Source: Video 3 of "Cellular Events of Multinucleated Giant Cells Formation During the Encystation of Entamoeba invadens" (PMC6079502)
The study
The authors put trophozoites of the reptilian parasite Entamoeba invadens (strain IP-1) into a low-nutrient, glucose-free medium at 25°C, which induces encystation. They use microscopy and live imaging to study the rare multinucleated giant cells (MGC) found in these cultures.

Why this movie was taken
It is part of the description of MGC motility, and records MGC in culture medium, not compressed between slide and coverslip. For live imaging, cell aggregates were dispersed with galactose and the culture was diluted and placed in tissue culture plates. Single panel, grey transmitted-light view on an inverted microscope; no fluorescent marker is evident. The MGC is presumably the much larger cell; the caption does not identify the smaller cells. The printed clock runs from 00:00 to 08:00, probably minutes:seconds, though the unit is not stated. No scale is given. The exact age of the culture is not stated.

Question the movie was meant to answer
Does the giant cell move in liquid medium, and if so, how?

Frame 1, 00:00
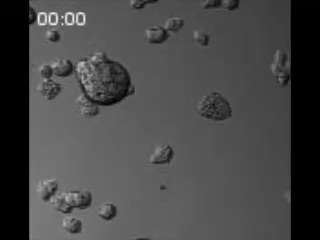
Entamoeba invadens answers glucose and nutrient loss by leaving its crawling, feeding trophozoite stage: in culture, cells gather into aggregates that free galactose blocks, round up and build chitin-walled cysts that end with four nuclei. A few become multinucleated giant cells instead; other work attributes these to fusion of trophozoites within the aggregates, with nuclei dividing afterwards (PMC7379229). Amoebae normally move as cortical actin and myosin squeeze fluid cytoplasm into a pseudopod or bleb, while adhesion to a surface gives that pressure something to push against. The question is whether a cell this large, uncompressed in medium, can still polarise and travel. A review describes giant cells in medium as slow, non-adherent and floating (PMC10543420), so drift is a real alternative.

At the start the presumed giant cell is a thick, nearly spherical body about three times as wide as most neighbours, so perhaps some twenty-fold larger in volume. Its rounded form suggests high cortical tension and little spreading on the plate. Its cytoplasm is coarsely granular, and nuclei cannot be counted in this view. Small lobes at its edge could be blebs or pseudopods, or attached small cells; the granular body beneath it looks more like a separate amoeba. The smaller cells, single or in clusters left after dispersal, are rounded or irregular, probably trophozoites and encysting cells. A single frame cannot yet show movement.

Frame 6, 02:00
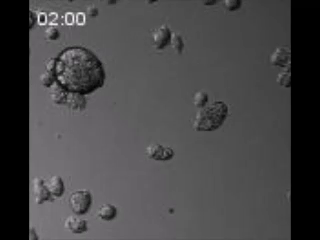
The giant cell does polarise and travel: within the first minute it pushes a broad, granule-filled lobe toward the small cells beside it, leaving a deep cleft between lobe and main body, and by 02:00 it is a single round body again, displaced by roughly half its diameter. Contraction of cortical actomyosin probably drove the cytoplasm into the lobe through a weakened patch of cortex, after which the rear was drawn in and tension restored the sphere. The cleft resembles a cytokinetic furrow, but no second cell separated.

Passive drift is unlikely, because nearby single cells hardly moved and a loose particle drifted a different way; weak adhesion to the plate, or to neighbours it now touches or overlies, may have provided grip. The granular body beneath it stays distinct, supporting a separate amoeba, while the small lobes at its edge have disappeared, so some were probably protrusions. The larger granular amoeba elsewhere changes shape but travels little.

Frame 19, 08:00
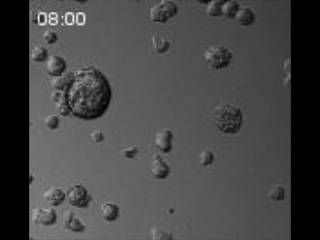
The giant cell moves in bursts without holding one direction. From 02:00 to 04:00 it mostly reshapes in place, by 05:00 it has shifted back over its small neighbours, and by 06:00 it has surged away by more than half its diameter, with a broad bulge on the far side and an indented flank. It then backs up slightly, rounds and advances again, for a net gain of only about half a diameter since 02:00. Probably its cortex yields at one site, cytoplasm flows in and contraction restores the sphere, with no stable front. Such pliability argues against a rigid cyst wall, and it does not divide.

The surge uncovers several separate amoebae, so the giant cell had overlain at least some of them rather than fusing with or engulfing them. Small cells elsewhere travel on different schedules while others stay put, suggesting crawling, though some drift of loosely attached cells cannot be excluded.

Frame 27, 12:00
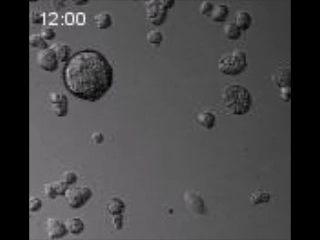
The giant cell takes another step, and here its elongation and rear retraction can be separated. It shifts a little by 09:00, with one side flattened, and is nearly round at 10:00. By 11:00 it has become oval while its rear barely moves; by 12:00 the rear has pulled in by more than a quarter of a diameter and left a neighbouring amoeba behind. A small point remains at the trailing side, perhaps a retracted tail or last attachment. Net travel over the four minutes is only about 0.3 diameter, probably through cytoplasm flowing forward before the rear cortex contracts.

The smooth lobe at the front at 11:00 could be a granule-poor bleb, but a small cell of similar width lies ahead at 12:00, so it may have been an amoeba crawling out from beside or under the giant cell; budding cannot be excluded.

A small cell and a particle stay put, arguing against bulk flow. The larger granular amoeba, which earlier travelled little, now elongates, re-rounds and moves similarly.

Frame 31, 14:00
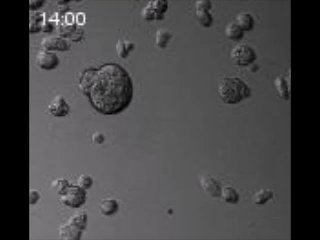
The giant cell turns and takes a larger step, heading partly toward the side that was trailing at 12:00, so its polarity is not fixed. By 13:00 it breaks contact with the neighbour behind it and swells asymmetrically at the new front, while its rear advances only slightly. By 14:00 most of the cytoplasm sits in a round main body about half a diameter farther on, with a granular lobe lagging behind a cleft. Contractile cortex probably constricts the cell at this neck while pressure drives cytoplasm forward.

The lobe is probably the rear not yet emptied, because no separate amoeba of that size lay beside the cell at 13:00. An overlain amoeba coming into view, or the start of a division, remains possible.

A nearby small cell and the particle again barely move, arguing against bulk flow. Another small cell, if followed correctly, travels several of its own diameters while staying rounded, so some drift is possible there.

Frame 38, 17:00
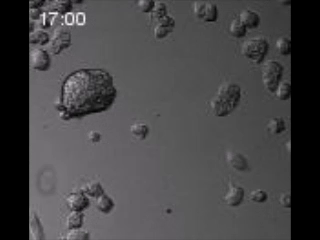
The giant cell completes one step and then reverses. By 15:00 the lagging lobe has merged back into the main body, leaving no second cell, so it was most likely an unemptied rear rather than a division. The old rear is now ragged with small points, like the wrinkled tail (uroid) of other amoebae, probably surplus membrane gathering as the cortex contracts.

By 16:00 a smooth, rounded front bulges back toward the neighbouring amoeba, while the opposite side tapers into a coarse rear. Pressure has probably found a new weak site in the cortex. By 17:00 the rear has broadened and the underside flattened, with little further travel, so the cell mostly reshapes again.

The neighbouring amoeba barely moved before the giant reached it, and by 17:00 only small knobs remain visible there. It is probably overlain, as others were earlier, though engulfment cannot be excluded. A nearby small cell and the particle stay put, again arguing against flow.

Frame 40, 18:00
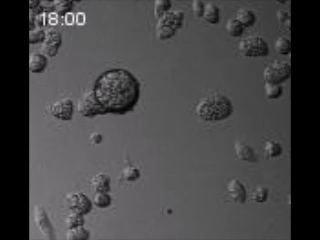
The giant cell reverses again and takes one of its larger steps. The coarse side that formed its rear at 16:00-17:00 is now the leading edge of a smooth, round body that has moved more than half a diameter away from the overlain neighbour. A cortex that was rear a minute or two ago can therefore become front, probably because contraction relaxes there and cytoplasm flows in as the opposite side tightens.

Its departure reveals a granular amoeba where only knobs had shown, so that neighbour was most likely overlain, not engulfed.

A thinner granular lobe trails the giant cell. It could be an adherent, unemptied rear, but the main body's outline continues across it, so a second amoeba lying partly underneath is equally plausible. That weakens my confidence about the similar lobe at 14:00.

A nearby small cell and the particle stay put. Another small cell has probably travelled over two diameters, with a fine thread pointing back along its path, perhaps a retraction fibre from crawling.

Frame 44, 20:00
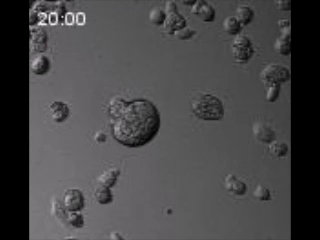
The giant cell takes two more steps, turning between them, for a net gain of most of a diameter. By 19:00 the trailing granular lobe is no longer separate and the cell has become one broad, round body about half a diameter away. By 20:00 most of the cytoplasm has moved on again, behind a smooth front, leaving a new granular lobe at the rear beside a cleft. Contraction probably holds a neck there while the rear empties last.

No amoeba stayed behind where the lobe had been, and the granules now look continuous between lobe and main body. This shifts the balance back toward an unemptied rear, though a partner carried along or crawling beneath is still possible.

The giant cell touches a small round cell at 19:00, then leaves it almost in place, so this contact brought neither lasting attachment nor uptake. The particle also stays put, again arguing against flow. The larger granular amoeba shifts slightly, then mainly reshapes.

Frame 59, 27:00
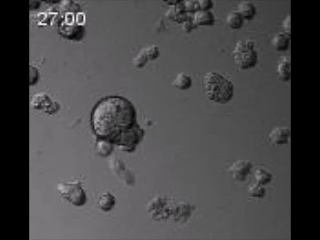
The giant cell finishes one step, reverses, and ends in the same state of a smooth front with a rear still emptying. The lobe lagging at 20:00 is absorbed by 21:00 with no cell left behind, again favouring an unemptied rear. A paler lobe appears on that side at 22:00, and by 23:00 the region is broad and ragged. By 24:00 this former rear is the smooth front of an oval cell. Cortical contraction has probably relaxed there and tightened at the opposite end, which is ragged by 26:00 and a crumpled lobe behind a neck at 27:00. Net travel since 22:00 is about half a diameter.

The giant touches the small round cell again at 25:00-26:00. At 27:00 a rounded body protrudes nearby, but it is wider than that cell and off its site, so it may be a bleb or another amoeba.

The larger granular amoeba travels about its own diameter, touches another amoeba from 23:00 to 25:00 and is apart by 26:00, so this contact did not visibly end in fusion. A ragged two-part clump, probably the same one throughout, sweeps past at one to two giant diameters per minute from 24:00 and lodges over the fixed particle by 26:00. Its speed, well above the giant's, suggests a loose body carried by a current while attached cells stay put.

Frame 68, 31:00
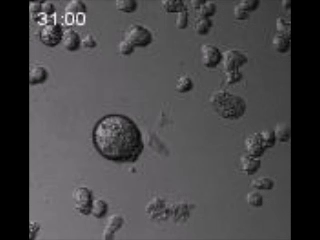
The giant cell reverses once more, then mostly reshapes in place. By 28:00 the main body has moved more than a third of a diameter, partly back toward the crumpled rear, probably because cortical tension eased there and cytoplasm returned. A dark bulge on its flank shrinks through 29:00 and is gone by 30:00, leaving no separate cell; this fits absorption of a cell lobe rather than division. A small ragged knob remains at 31:00.

The giant now covers the site of the small round cell, which is out of view and probably overlain again, although engulfment cannot be excluded. The rounded body that protrudes beside it at 27:00 shrinks to a knob at 28:00 and then vanishes, as a retracting bleb or an overlain amoeba would.

A dark particle swings around the giant at nearly constant distance, perhaps tethered to its surface, though local flow is possible. A small cell near the larger granular amoeba stays put, while that amoeba advances over half its length. Two smaller cells touch from 28:00 yet keep separate outlines.

The ragged pair I called amoebae keeps an identical outline and place, so it may be attached debris or dead cells. It and the attached cells show no drift of the plate, but another two-lobed body sweeps past at more than a giant diameter per minute, so loose objects do drift.

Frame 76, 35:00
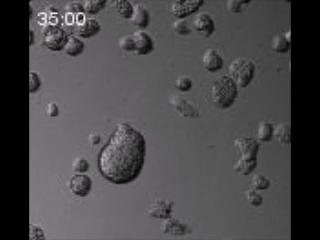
The giant cell first wobbles in place, then elongates into a new step. By 32:00 it has absorbed the ragged knob and become a smooth sphere, shifted slightly away from the knob's side; by 33:00 it has shifted back. It turns egg-shaped at 34:00, and by 35:00 its front has advanced about a third of a diameter. The rear follows less, leaving a narrow, granular, knobby end. Probably the front cortex yields while contraction squeezes cytoplasm from the rear, which has yet to empty.

A small round cell emerges intact at the giant's flank at 33:00 and stays there as the giant leaves. It sits almost exactly where the small round cell was last seen, so it is probably the same cell, overlain rather than engulfed, though expulsion remains possible.

The dark particle does not copy the giant's return at 33:00, yet it stays about three-quarters of a giant diameter from its centre until 34:00, so a slack tether remains possible. By 35:00 the giant has advanced over it. The ragged pair now rearranges, so I should not treat it as a fixed flow reference. A pale body drifts steadily past a stationary small cell, so gentle flow may move loose objects, but it would not explain the giant's reversals.

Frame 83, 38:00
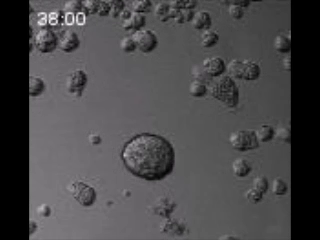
The giant cell finishes one step, then takes another almost at right angles to it, so emptying a rear does not fix the next front. By 36:00 it has absorbed the narrow end and rounded up. By 37:00 it has become an indented oval, and by 38:00 it is again nearly round, about half a diameter from its 35:00 position. Probably a new cortical site yielded while contraction drew in the old side, now slightly pointed.

A tiny point at its edge at 36:00 lies where the dark particle sat before the giant advanced over it, and that particle stands clear again at 37:00. It was therefore probably uncovered, not shed.

The small round cell left behind stays fixed, while two loose-looking bodies travel in nearly opposite directions, so no single uniform flow explains the movement.

Two neighbouring amoebae come to overlap, still with an internal boundary at 38:00, so fusion is not shown. Elsewhere a two-lobed body separates into two by 37:00, either touching amoebae parting or a division.

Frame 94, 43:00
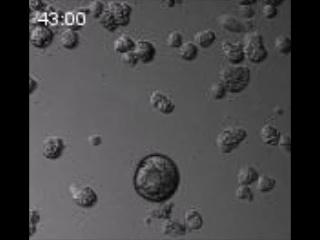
The giant cell takes another half-diameter step, then stalls as a sphere. At 39:00 it bulges forward on a smooth front while a narrow granular lobe extends slightly beyond its old edge on another side, so two regions of cortex probably yielded at once. By 40:00 the lobe is absorbed, most likely by contraction returning its cytoplasm to the main body. The cell is nearly round by 41:00, then shifts only a little, beside the ragged pair; whether contact stopped it is unclear.

A small amoeba, if followed correctly, passes close to the giant's flank and moves on without uptake or fusion. Several small cells travel roughly the giant's way. The dark particle also advances about 0.7 giant diameter, staying just off the giant's surface, so a tether or a shared weak current is possible, although the small round cell stays fixed.

The small two-lobed body behind the giant loses its internal boundary by 40:00, then shows a pale projection by 43:00. One blebbing amoeba, overlap and fusion all remain possible.

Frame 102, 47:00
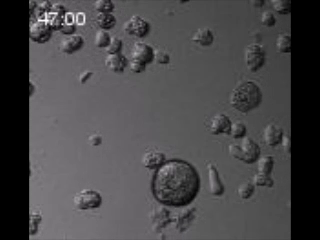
The giant cell travels less than half a diameter in two short shifts separated by a stall, staying nearly spherical throughout. It moves toward the ragged pair by 44:00, rests there until 46:00, then veers off by 47:00. Its edge is rough at 44:00, and a small pale point, perhaps a bleb or tail, stands out at 45:00-46:00 before the outline smooths. Probably the cortex yields only slightly, so little cytoplasm moves; rolling is also possible. The ragged pair rearranges near the giant but is not carried along.

A small smooth cell, probably an amoeba, passes the giant at more than its own diameter per minute, trailing a ragged tail at 46:00 and stretched into a club by 47:00. This persistent polarity contrasts with the giant's changing fronts. A granular amoeba also approaches and touches the giant, keeping a separate outline, so fusion is not shown. The fixed small round cell again argues against bulk flow.

The pale projection seen behind the giant at 43:00 is absent by 44:00, favouring a retractable bleb, although an overlapping cell remains possible.

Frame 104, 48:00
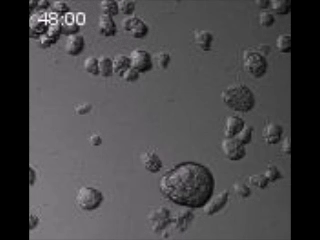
The giant cell starts another step, again elongating before its rear empties. Its smooth front advances about a third of a diameter, while the opposite side follows roughly half as far and narrows into a coarse, granular end, turning the sphere into an egg. Probably the front cortex yields as contraction at the rear squeezes cytoplasm forward. The rear's granules look continuous with the main body, favouring an unemptied rear over an overlain cell.

The granular amoeba that touched the giant is now separated by a clear gap and has hardly moved, so this contact ended without fusion or uptake. The club-shaped amoeba, if followed correctly, has turned into a slanted spindle beside the giant's front flank, so its polarity was less persistent than I suggested at 47:00. Whether contact or its own steering turned it is unclear.

The small round cell and ragged pair stay nearly in place, arguing against bulk flow. Several neighbouring amoebae cluster more tightly but keep visible boundaries.

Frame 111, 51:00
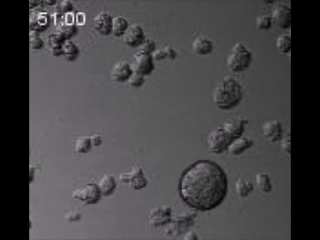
The giant cell abandons the step it began at 48:00, then moves the same way after a pause. By 49:00 its extended front has pulled back while the narrow rear, now edged with small points, stays put. Cortical tension probably rose at the front and returned cytoplasm rearward, so elongation does not commit the cell to emptying its rear, as I had implied. It rests until 50:00, slightly flattened on its front flank, then shifts about 0.4 diameter by 51:00 as a smooth near-sphere. A brief bulge between frames or rolling could both explain this.

The spindle amoeba curves away around the ragged pair, and the granular amoeba also withdraws, later extending a thin projection away from the giant; neither shows fusion or uptake. Two small amoebae leave a cluster and probably reach the fixed small round cell by 50:00, while their former neighbours stay nearly in place. This favours independent crawling over uniform flow.

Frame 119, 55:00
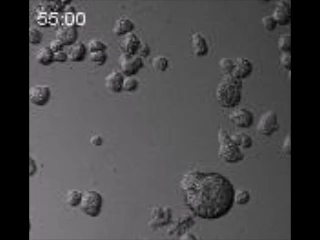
The giant cell again turns its rear into a front. By 52:00 it has shifted about an eighth of a diameter, then it pauses through 54:00 as a near-sphere, with small dark knobs gathering on the trailing side. By 55:00 most of its cytoplasm has surged past those knobs, roughly 0.4 diameter back that way, leaving a coarse granular lobe behind a cleft. Slow cortical rearrangement during the pause probably ended with that side yielding, while contraction at the neck delays emptying of the new rear. The lobe lies within the cell's former outline, favouring an unemptied rear, although an overlain amoeba is possible. Surface knobs therefore do not predict which end stays rear.

The front now touches a small amoeba that had barely moved, and a distant small round cell stays fixed as its neighbour leaves, again arguing against bulk flow. The larger granular amoeba touches another by 53:00, separates by 54:00 and touches again, with boundaries still visible, so fusion is not shown.

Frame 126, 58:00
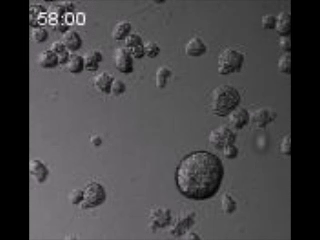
The giant cell begins to empty its rear, then turns that end back into a front. By 56:00 the body has advanced about 0.2 diameter while the lagging lobe shrinks to a low, pointed remnant. By 57:00 the remnant has filled out smoothly as the opposite front pulls in, probably because cortical tension there drives cytoplasm back. The cell ends as a smooth sphere another 0.3 diameter away. No amoeba is left where the lobe was, favouring an unemptied rear over an overlain cell.

The small amoeba at the old front narrows, partly disappears beside the giant, then emerges intact as a teardrop, so neither uptake nor fusion followed. A distant cell, if followed correctly, drifts roughly opposite to the giant's net movement, so that flow would not explain its travel.

Near the larger granular amoeba, a granular cell and a small neighbour share one oval outline at 56:00, become two-lobed at 57:00 and show the small cell protruding with its own edge at 58:00. They most likely overlapped instead of fusing. Another overlapping pair also separates by 58:00.

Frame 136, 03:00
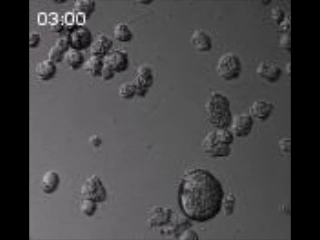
The giant cell starts a step, retracts it, and then steps the opposite way. By 59:00 it has flattened and moved about 0.2 diameter onto the granular amoeba beside it, but by 00:00 it has withdrawn and left that amoeba intact, so there was no uptake or fusion with the giant. A darker bulge bounded by a notch appears on its opposite flank at 01:00 and is gone by 02:00, probably a local cortical yield reabsorbed as tension recovered. By 03:00 the cell is egg-shaped and has surged nearly 0.4 diameter toward the ragged pair. The small amoeba at its flank and the isolated round cell hardly move, again arguing against bulk flow. The clock passes 59:00 to 00:00, supporting minutes as its unit.

The granular amoeba and the small cell already touching it overlap into one outline at 00:00-01:00, and the pair looks two-lobed at 03:00. This favours another overlap, although fusion cannot be excluded. Elsewhere, a dark round cell moves into a cluster and touches several amoebae. This is perhaps renewed lectin-mediated aggregation, since dilution lowers the galactose that dispersed them, though adhesion is not tested here.

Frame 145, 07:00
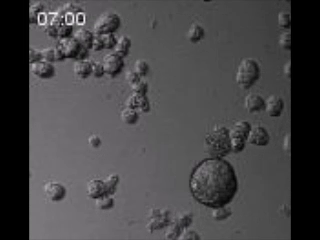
The giant cell reshapes before it travels, again in a new direction. Through 05:00 it shifts only about 0.15 diameter, first tapering to one end and then flattening at several sides, so tension is probably uneven around its cortex with no site yet dominating. By 06:00 it has stretched away from the ragged pair behind a broad, smooth front and a narrower rear; by 07:00 the rear has pulled in, leaving a sphere about 0.4 diameter from its 03:00 position. The ragged pair and isolated round cell stay put, again arguing against bulk flow.

The larger granular amoeba compacts and moves toward the giant until they touch, so both contribute to the meeting; boundaries remain visible. The small flank amoeba slips partly beneath the giant and re-emerges, excluding lasting uptake.

The two-lobed pair resolves into separate cells by 04:00-05:00, favouring overlap over the fusion I left open. The distant cluster persists while its cells rearrange, suggesting contacts that hold but continually remodel.

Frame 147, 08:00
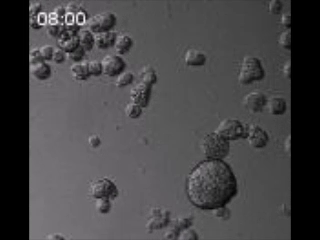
The giant cell pauses after its step. It stays nearly round and shifts less than a tenth of a diameter, though it looks slightly broader, with a small blunt shoulder on one flank. Cortical tension is probably nearly balanced, with at most a weak local yield; the shoulder could also be an amoeba partly beneath it. The flank amoeba shows less of itself, so it is probably overlain again.

The larger granular amoeba compacts into a sphere against the giant, still with a clear boundary, while its two-lobed neighbour stretches and swings round to touch it. Contact again comes without visible fusion. In the looser chain, one small cell separates as two others join into an elongated granular outline, where overlap or fusion is possible.

The isolated round cell and ragged pair stay put as other cells move. Across the roughly 68 minutes, the giant does move in medium, through repeated, reversible steps rather than persistent crawling; contractile pressure remains the likely, untested driver.

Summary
Starved *Entamoeba invadens* cells prepare to encyst, but a few become giant cells. Here a presumed giant, about three times as wide as most neighbours, kept a pliable surface and moved throughout the roughly 68 minutes. Its usual cycle was a smooth front bulging out, granular cytoplasm filling it, a narrow rear lagging, then rounding (11:00-12:00, 14:00-15:00, 35:00-36:00). Probably the cortex yields at one site while actomyosin squeezes cytoplasm forward. Larger steps covered about a third to just over half a diameter within a minute or two; in most minutes it shifted less than a fifth. Fronts often failed or reversed (18:00, 24:00, 49:00, 57:00), so early travel largely cancelled out. Most net gain came between 17:00 and 51:00, about three diameters; from 51:00 to 08:00 it gained only about a fifth of one. Small amoebae crawled, blebbed and clustered meanwhile. The giant overlay several, but those I could follow reappeared intact, and I saw no division or lasting uptake.

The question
The movie clearly shows that the giant changes place in liquid medium, ending about three diameters from its start after a path of roughly thirteen. Its direction in one minute says almost nothing about the next. Frames 00:00, 17:00, 35:00 and 51:00 show the travel. Whenever visible from about 09:00 to 08:00, a small round cell stays within half its own diameter, and the giant reverses repeatedly, so uniform flow is unlikely. Drift is not excluded, however. Loose bodies sweep past at one to two giant diameters per minute (24:00-26:00, 28:00-31:00), a dark particle stays near the giant from 27:00 to 43:00, and other work describes giants in medium as non-adherent and floating, moving more under confinement (PMC10543420).

How it moves is only partly answered. Elongation before rear retraction (11:00-12:00, 35:00-36:00) and lagging lobes absorbed later (14:00-15:00, 20:00-21:00) support pulsed, whole-cell protrusion and contraction without a fixed front. Some nearly round shifts could be rolling or drift. Adhesion, actin and myosin are not visible, so the driving force remains inferred.

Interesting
First, the giant repeatedly turns its rear into its front, as at 16:00-18:00, 23:00-24:00 and 56:00-57:00. Large volume or many nuclei alone may not explain this, since giant multinucleated *Dictyostelium* cells keep one front while chemotaxing (PMC12824319); weak adhesion or the lack of a guiding cue are other guesses. Labelling actin, myosin II and nuclei, and comparing tracks on adhesive and non-adhesive plates with and without a myosin inhibitor, would test it.

Second, the giant touches or overlies many amoebae without visible fusion. This agrees with reports that giants fuse with each other but apparently not with ordinary trophozoites (PMC10543420), so a competent partner may be needed. I am fairly confident for neighbours that reappear, less so elsewhere. Mixing two cytoplasmic labels and imaging in three dimensions would test it.

Third, neighbouring amoebae gather into a larger, remodelling cluster, obvious by 08:00. Free galactose blocks aggregation in encystation culture (PMC7379229), so its dilution may let lectin contacts recover, but drifting arrivals or settling could contribute. The gathering is clear and the mechanism uncertain; re-adding galactose, with another sugar as control, would test it.

